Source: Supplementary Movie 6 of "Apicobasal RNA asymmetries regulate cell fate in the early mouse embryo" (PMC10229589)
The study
The authors film living mouse preimplantation embryos (wild-type FVB/N) with fluorescent dyes and tagged proteins. They ask where RNA lies inside the cells, whether and how it is moved, and whether its position matters for what the cells become.

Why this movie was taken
It is part of the tests of whether lysosomes have any role in RNA movement. It is a close-up in a live 16-cell stage embryo; no drug or knockdown is mentioned. Magenta is RNA, labelled with an RNA-selective dye (F22 is the main one used in the paper). Teal is LysoSensor Green, a dye for lysosomes. There is one panel with both colours overlaid. The clock reads seconds, from 00:00 to 17.67; there are about 30 distinct images, and part of the sequence may be replayed. In the replay, a white arrowhead marks RNA and a yellow one the lysosome; the authors also draw a grey arrow. Scale bar 1 µm.

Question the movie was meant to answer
Over a few seconds, how do RNA foci and LysoSensor-labelled structures behave relative to each other, in position and in any movement?

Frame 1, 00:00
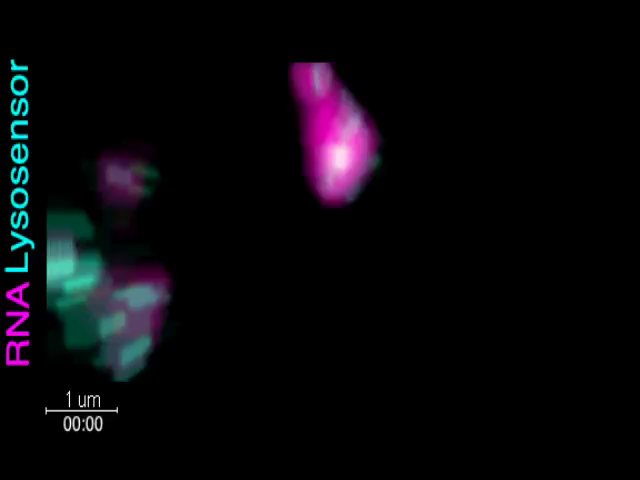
The parts are a patch of cytoplasm a few micrometres across inside a 16-cell mouse embryo, RNA-rich foci, and acidic organelles. At this stage outer cells have an apical-basal axis and inner cells lack an apical domain, so where RNA sits could affect what each daughter inherits. The RNA dye reports bulk RNA, probably mostly ribosomal, rather than one transcript. LysoSensor accumulates in acidic lumens, marking lysosomes and probably late endosomes. In other cells, lysosomes travel along microtubules on kinesin and dynein; in neurons, RNA granules can hitchhike on them through the adaptor annexin A11 (PMC6890474). The experiment asks whether RNA and lysosomes here likewise stay together and move as a unit.

At the start, the two are already close. One RNA-rich body, about 1 µm wide and at least 2 µm long before its tail leaves the field, carries LysoSensor signal along one flank and in its brightest part. About 3 µm away, a lysosome-rich cluster, also cut by the field edge, abuts a mixed RNA-lysosome patch, with a smaller, dimmer mixed focus nearby. The cytoplasm on the far side of the RNA-rich body has no detectable foci, so anything arriving there should be easy to see. This overlap could mean tethering, RNA inside lysosomes for degradation, or chance proximity blurred together at this resolution. One frame cannot separate these, but shared motion would favour physical attachment.

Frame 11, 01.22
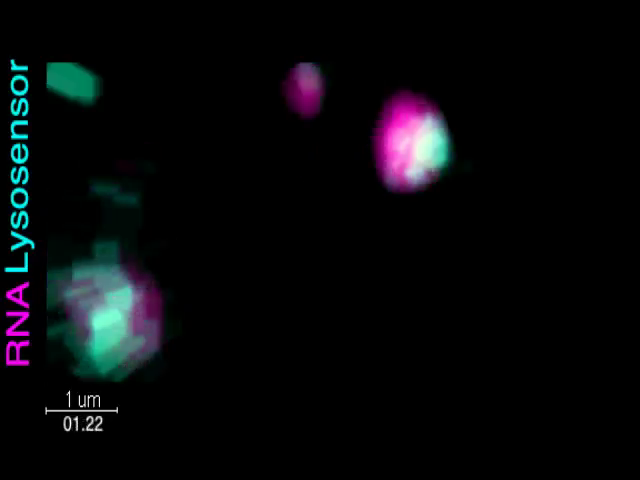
The RNA-rich body is now moving with LysoSensor signal still on it, the first sign that the two may be physically coupled. Its main mass shifts about 1 µm in 1.22 s, in two similar steps away from the lysosome-rich cluster. That cluster changes internally but stays roughly in place, so drift of the whole cytoplasm is unlikely. The speed, about 0.9 µm/s, is within the range of kinesin or dynein in other cells and probably too fast for diffusion of something this large, although two steps cannot prove motor transport.

As the body advances, its narrow tail thins and parts, leaving a smaller mixed focus behind. This could be a shared body splitting or two touching foci separating. LysoSensor signal now forms a bright cap on the leading side, as expected if a lysosome pulls RNA. However, a lysosome rotating into view or arriving from another depth would look similar. A lysosome without detectable RNA also appears elsewhere, so pairing is not universal.

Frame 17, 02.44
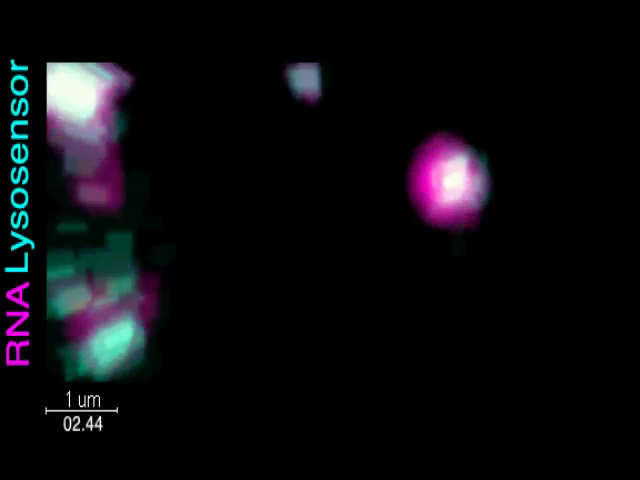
The RNA-rich body keeps travelling as one unit with its lysosome, which strengthens the case for physical attachment, but it has changed course. Once free of its tail it turns by roughly 40-50° and covers about another 0.75 µm in 1.22 s, slowing in the second half (about 0.8, then 0.45 µm/s). The two steps after the turn point much the same way, as expected if the cargo switched to another track or was released from the pull of its tail; a motor-driven run could do either, but nothing here identifies a motor or track.

LysoSensor signal dims midway, then returns as a bright overlap still within the leading half. The lysosome may turn or shift in depth against the RNA, but LysoSensor appears in only about four brightness steps, so a weak signal could flicker by itself.

The focus left behind vanishes and reappears in place. It is cut by the field edge, so it probably slips in and out of view, and it does not follow the body. The lysosome-rich cluster rearranges locally, with RNA around and between its lysosomes, without net travel. Where a lysosome without detectable RNA had shown, a bright mixed RNA-lysosome patch now enters from the corner of the field, so that lysosome is weak evidence against pairing.

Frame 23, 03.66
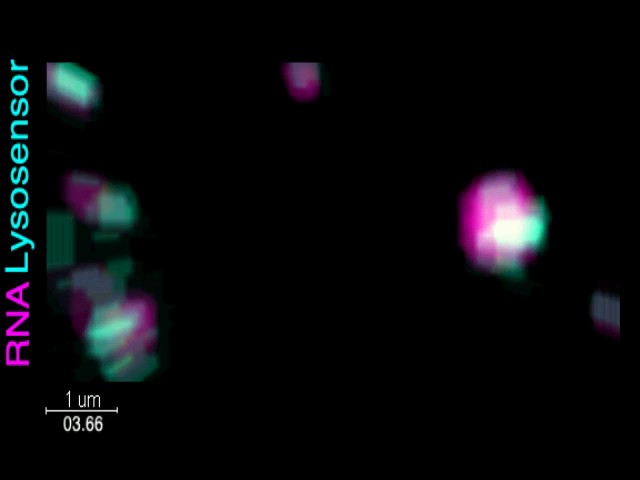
The RNA-rich body and its lysosome remain paired and speed up again, holding the course set by the earlier turn. Together they cover about 0.9 µm in 1.22 s, at roughly 1 µm/s and then 0.5 µm/s, so the earlier slowing was a lull rather than the end of the run. Uneven speed on a straight course resembles motor-driven cargo in other cells, though local cytoplasmic flow is not excluded.

The LysoSensor signal brightens and now protrudes past the RNA on the leading side, with strong overlap behind it; its centre lies about 0.2 µm ahead of the RNA's. RNA fills the trailing side, an order that fits a lysosome towing attached RNA. It could also be pushed, or both could ride a shared carrier.

The left-behind focus keeps its place along the field edge, arguing against bulk flow. The lysosome-rich cluster again only reshuffles. The bright mixed patch in the corner shrinks in both signals together, keeping RNA and LysoSensor at similar areas, as expected if the mixed structure is leaving the view rather than losing its RNA. A dim mixed focus also appears at the field edge ahead of the travelling body; its origin is unclear.

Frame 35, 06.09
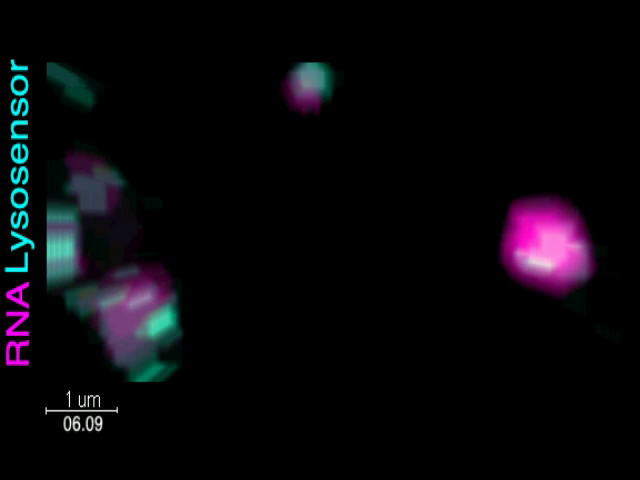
The RNA-rich body is slowing without releasing its lysosome: the pair advances about 0.7 µm in 2.43 s, averaging roughly 0.3 µm/s against 0.7 µm/s before. Every step still points outward, with no reversal, so this looks like persistent transport that is losing pace rather than a switch to random jostling. In other cells, motor-driven cargo slows when motors detach, compete or meet crowding. Any of these could apply here, as could motion into depth.

The bright leading LysoSensor cap is lost within 0.6 s, and the brightest remnant ends as a narrow streak within the RNA. Taken as a whole, however, the LysoSensor signal stays centred about 0.1-0.2 µm ahead of the RNA throughout, so a lysosome-first order survives even as the signal weakens. The dimming could be rolling, a depth change or low dye signal. A leading position fits towing but does not prove that the lysosome pulls.

The left-behind focus keeps its lateral place while its LysoSensor signal flickers, again arguing against bulk flow. The cluster does more than rearrange: its RNA signal drops to about half, then recovers by 06.09, and LysoSensor dips less. Material probably moves through depth or across the field edge. The focus ahead comes and goes, so no meeting is visible.

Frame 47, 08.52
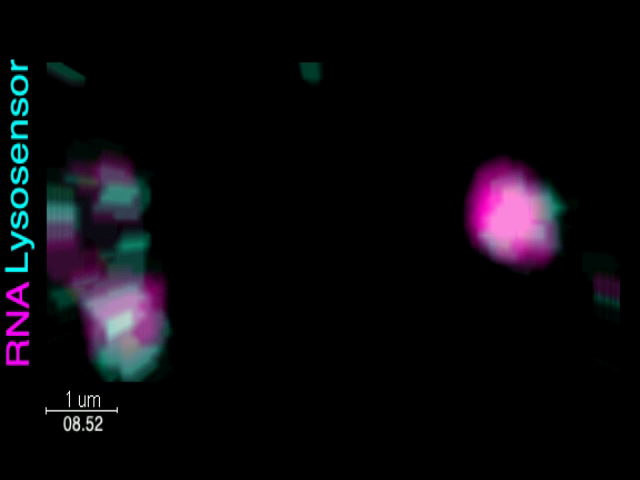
The RNA-rich body and its lysosome stop travelling outward and then back away together. The pair barely moves for about 1.2 s, then retreats about 0.6 µm on an oblique path, roughly reversing its last course, at about 0.7 and then 0.4 µm/s. The earlier slowing therefore looks like the end of the outward run, not persistent transport merely losing pace. Vesicles carrying both dynein and kinesin run, pause and reverse without extra regulators (PMC10662051), so opposing motors could explain this; elastic recoil, a track switch or local flow could too.

During the pause, a mixed RNA-lysosome structure at the field edge abuts the body's outward side, and RNA signal is continuous between them in two successive images, until the retreat opens a gap. It may have blocked the body or briefly docked with it, but blur alone could join them and no transfer is resolved. LysoSensor signal ends protruding on the outward side, now the trailing one, so the lysosome need not lead. Coupling surviving a change of direction strengthens physical attachment.

The cluster gains RNA signal by roughly half, with a smaller rise in LysoSensor, and dim RNA begins to fill the space between its patches; assembly, a depth change or entry from outside the field could do this. The left-behind focus fades at the field edge, losing its detectable RNA.

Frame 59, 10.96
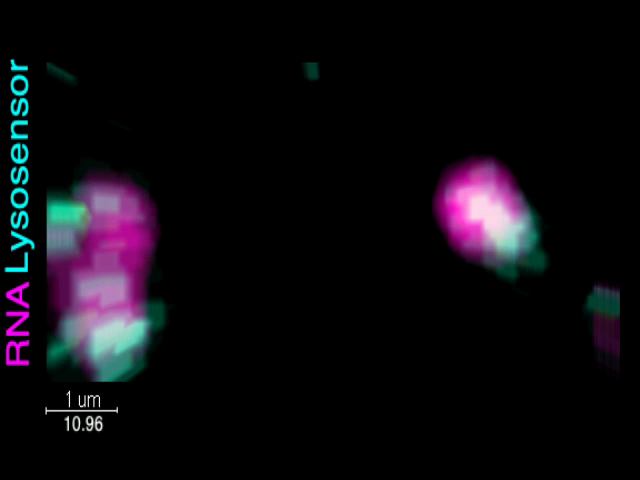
The RNA-rich body and its lysosome keep backing toward the cluster together, but slowly: about 0.4 µm in 2.44 s, or 0.2 µm/s. Most of that comes in the first 1.2 s, so the retreat fades from about 0.7 and 0.4 µm/s to near 0.1 µm/s. That decay fits elastic relaxation or crowded, weakly driven motion better than a brisk motor run home, though a slow motor or a tug-of-war remains possible. The lower patch of the cluster also draws back by about 0.2 µm in the same direction late in the interval, so slow local flow could contribute to the creep.

LysoSensor signal first sinks beneath dominant RNA, then returns brightly across the outward, trailing half and protrudes there. The lysosome thus again lies on its usual outward side while the direction of travel has reversed. The pair probably backed up without turning around, with the lysosome pushing, being dragged or sharing a carrier with the RNA. The outward mixed structure stays behind, with no evidence of transfer.

The main change elsewhere is in the cluster, where RNA signal rises by more than half and LysoSensor by about a quarter. RNA fills the gap between two mixed patches and stays there, and the upper patch spreads toward the travelling body. This could be local gathering or merging of RNA, or RNA arriving from another depth.

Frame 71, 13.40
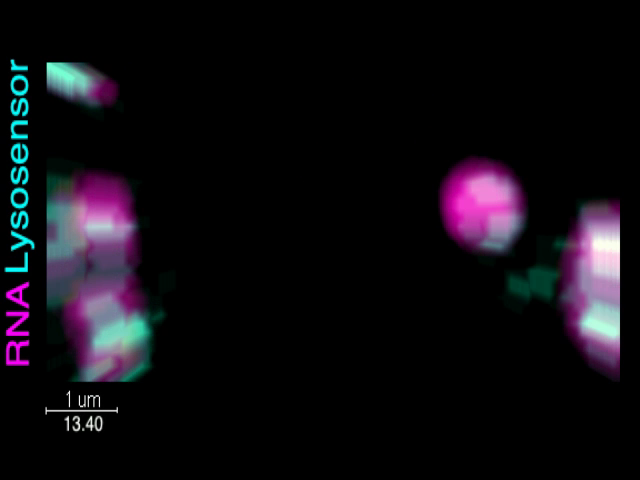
The RNA-rich body has stopped backing away and now sits almost still, with a net shift under about 0.1 µm in 2.44 s. Its retreat therefore faded out before it returned to the cluster. That fits a relaxation that has run its course or a tether, though balanced or detached motors are possible.

The pairing also looks looser. LysoSensor signal first bulges brightly from the outward side, then draws back over the RNA and nearly disappears, leaving a rounder RNA-rich body with weak overlap. A dim LysoSensor patch ends in the gap beyond it. Part of the lysosomal material may have detached, but a depth change or a separate lysosome would look similar. Without shared motion, this interval adds little evidence for physical coupling.

Beyond that gap, a much larger mixed RNA-lysosome structure enters from outside the field, leaving about 0.5 µm between them and no visible RNA transfer. In the cluster, the RNA bridge thins, weakening my suggestion of local merging.

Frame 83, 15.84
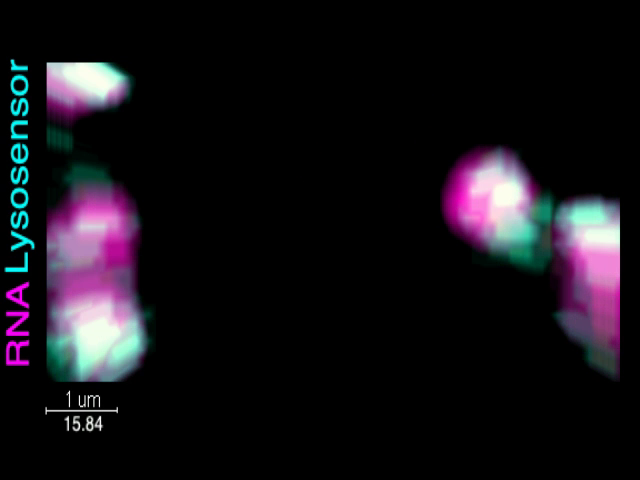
The RNA-rich body stays parked while strong LysoSensor signal returns to it, so the pairing probably never broke. Its RNA shifts by only about 0.1 µm in 2.44 s. LysoSensor almost disappears at first, then brightens within about 0.6 s along the familiar outward flank and comes to overlap much of that half. This weakens my suggestion that lysosomal material had detached: the lysosome more likely rolled or changed depth, although weak-signal flicker, recovered acidity or a newly arrived lysosome could look similar.

By the end, dim LysoSensor signal nearly spans the gap to the large mixed structure, with still fainter RNA signal in the same gap. The two mixed bodies may be making contact there, but one image with such weak signal could also be blur between close neighbours, and neither RNA transfer nor fusion can be resolved.

A small mixed focus reappears briefly at the field edge, where the left-behind focus used to lie. Bright LysoSensor and detectable RNA return together, so the old focus probably slipped back into view with its pairing intact. In the cluster, RNA signal rises by more than a third and strengthens the join between the two mixed patches, making local contact plausible again, but depth changes remain possible. The patch beyond also brightens in both signals.

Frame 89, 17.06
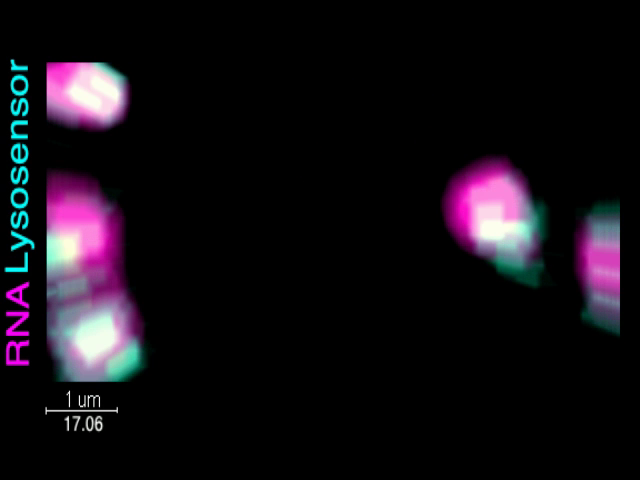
The RNA-rich body stays parked with its lysosome, shifting only about 0.1–0.2 µm in 1.22 s, so the journey appears to be over for now. Midway, LysoSensor signal fills the body's core, leaving an RNA-rich rim; within 0.6 s it is back on the outward flank, with RNA dominating the rest. That quick return fits a lysosome rolling over the RNA or shifting in depth better than stable engulfment, though RNA inside the lysosome is not excluded.

The possible contact with the large mixed structure does not last. The dim bridge of LysoSensor and fainter RNA disappears and a gap of about 0.4–0.5 µm opens, mainly because that neighbour recedes out of the field. The lysosome remains with its RNA, which argues against completed fusion or a stable dock.

In the cluster, RNA still joins the two mixed patches while LysoSensor redistributes. The patch beyond, cut by the corner of the field, fades and returns brightly in both signals, probably by moving in and out of view. The earlier shared outward run and retreat remain the main evidence for coupling.

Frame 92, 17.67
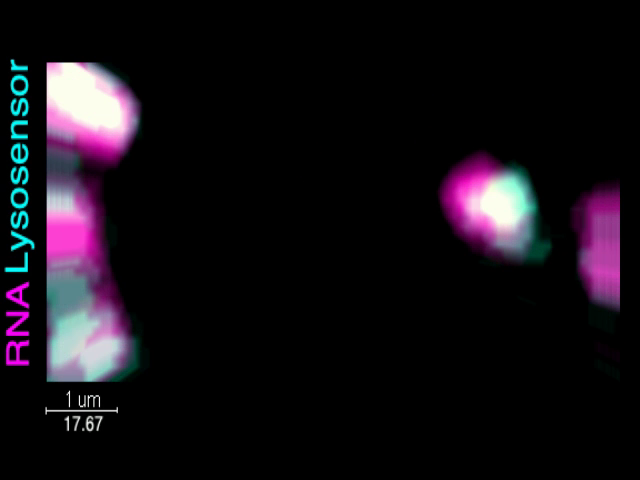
The RNA-rich body ends the recording parked with its lysosome, its centre moving no more than about 0.1 µm in 0.61 s. The brightest LysoSensor signal shifts about 0.3 µm along the outward flank and overlaps the RNA strongly, while RNA alone fills the inward side. The lysosome probably rolls or slides against RNA that is itself nearly still, though a change of depth could look the same. The large neighbour's LysoSensor signal dims by nearly half while its RNA stays, and a gap still separates it from the body.

The mixed patch beyond the cluster enlarges, and dim RNA and LysoSensor now bridge the former gap of about 0.6 µm. This could be local contact, but a single frame cannot exclude material entering from another depth or from outside the field. The cluster's near edge draws back by about 0.2 µm while the body does not follow, so the two are moving independently here.

Overall, the shared outward run of roughly 3 µm and retreat of about 1 µm support RNA-lysosome coupling. They do not identify the tether or motor, or show that lysosomes are needed for RNA movement.

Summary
In this patch of a 16-cell embryo, RNA-rich foci and acidic organelles, probably lysosomes and late endosomes, lie close together, but only one pair is seen to make a long journey. At 00:00 an elongated RNA-rich body carries LysoSensor signal. By 01.22 it has left a small mixed focus behind and is moving away from the lysosome-rich cluster; it then turns by roughly 40-50° and holds that course. Through 03.66 it travels at about 0.5–1 µm/s with its lysosome mostly ahead, then slows by 06.09, after roughly 3.2 µm. It pauses against another mixed structure, backs up about 0.6 µm by 08.52, creeps back further by 10.96, and stays almost parked from about 13.40 to 17.67. The lysosomal signal shifts over the RNA throughout, by rolling, depth change or weak-signal flicker, yet keeps returning to the outward flank. The cluster does not follow the fast run, so bulk flow alone is unlikely to explain it. The cluster's own RNA signal falls to about half near 04.27, then climbs several-fold by 10.96 as its patches become joined by RNA; gathering, depth and entry across the field edge cannot be separated. Microtubule motors, known to carry lysosomes in other cells, could drive the run, but neither motor nor track is visible here.

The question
Partly answered. One RNA-rich body and its LysoSensor-labelled partner overlap or touch for most of the recording and share an outward run (00:00–06.09), a pause and a retreat (to 10.96). In the run the LysoSensor signal is centred about 0.1–0.2 µm ahead of the RNA at every step, as expected if the lysosome leads; in the retreat it trails. The reversal is the strongest evidence for coupling, because chance neighbours would rarely turn back together. The brief LysoSensor losses, as near 13.40, are not clear separations, since signal returns by 15.84. Other mixed foci stay local or slip across the field edge, where they are cut off, so their travel cannot be fully judged. One travelling pair, uncertain depth and no perturbation leave open the tether, whether RNA is on or inside the lysosome, which partner is moved, and whether lysosomes are required.

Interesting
1. The lysosome sits mainly on the outward flank during both run and retreat, and still does when parked at 17.67. A delay between channels cannot alone explain this, and a fixed misalignment is unlikely because neighbouring mixed structures lack the same offset. The pair may have a preferred attachment side. Moderate confidence; fast volumetric imaging with a lysosomal membrane marker and labelled microtubules would test this.

2. The body changes from elongated with a tail to rounded as it leaves a mixed focus behind, and turns just afterwards. This could be fission, a deformable RNA assembly relaxing, a track switch, or touching foci separating. Low confidence; photoactivating one part and testing recovery after bleaching could distinguish these.

3. The body meets mixed neighbours twice, near 06.70–07.30 and 15.84, with RNA signal briefly continuous across, and parts again each time. These may be transient contacts that stop or dock cargo, or only blur between close neighbours. Low confidence; track many pairs in a larger volume, depolymerise microtubules or inhibit dynein and kinesin, and use an independent RNA tag to exclude dye trapping in acidic lumens.

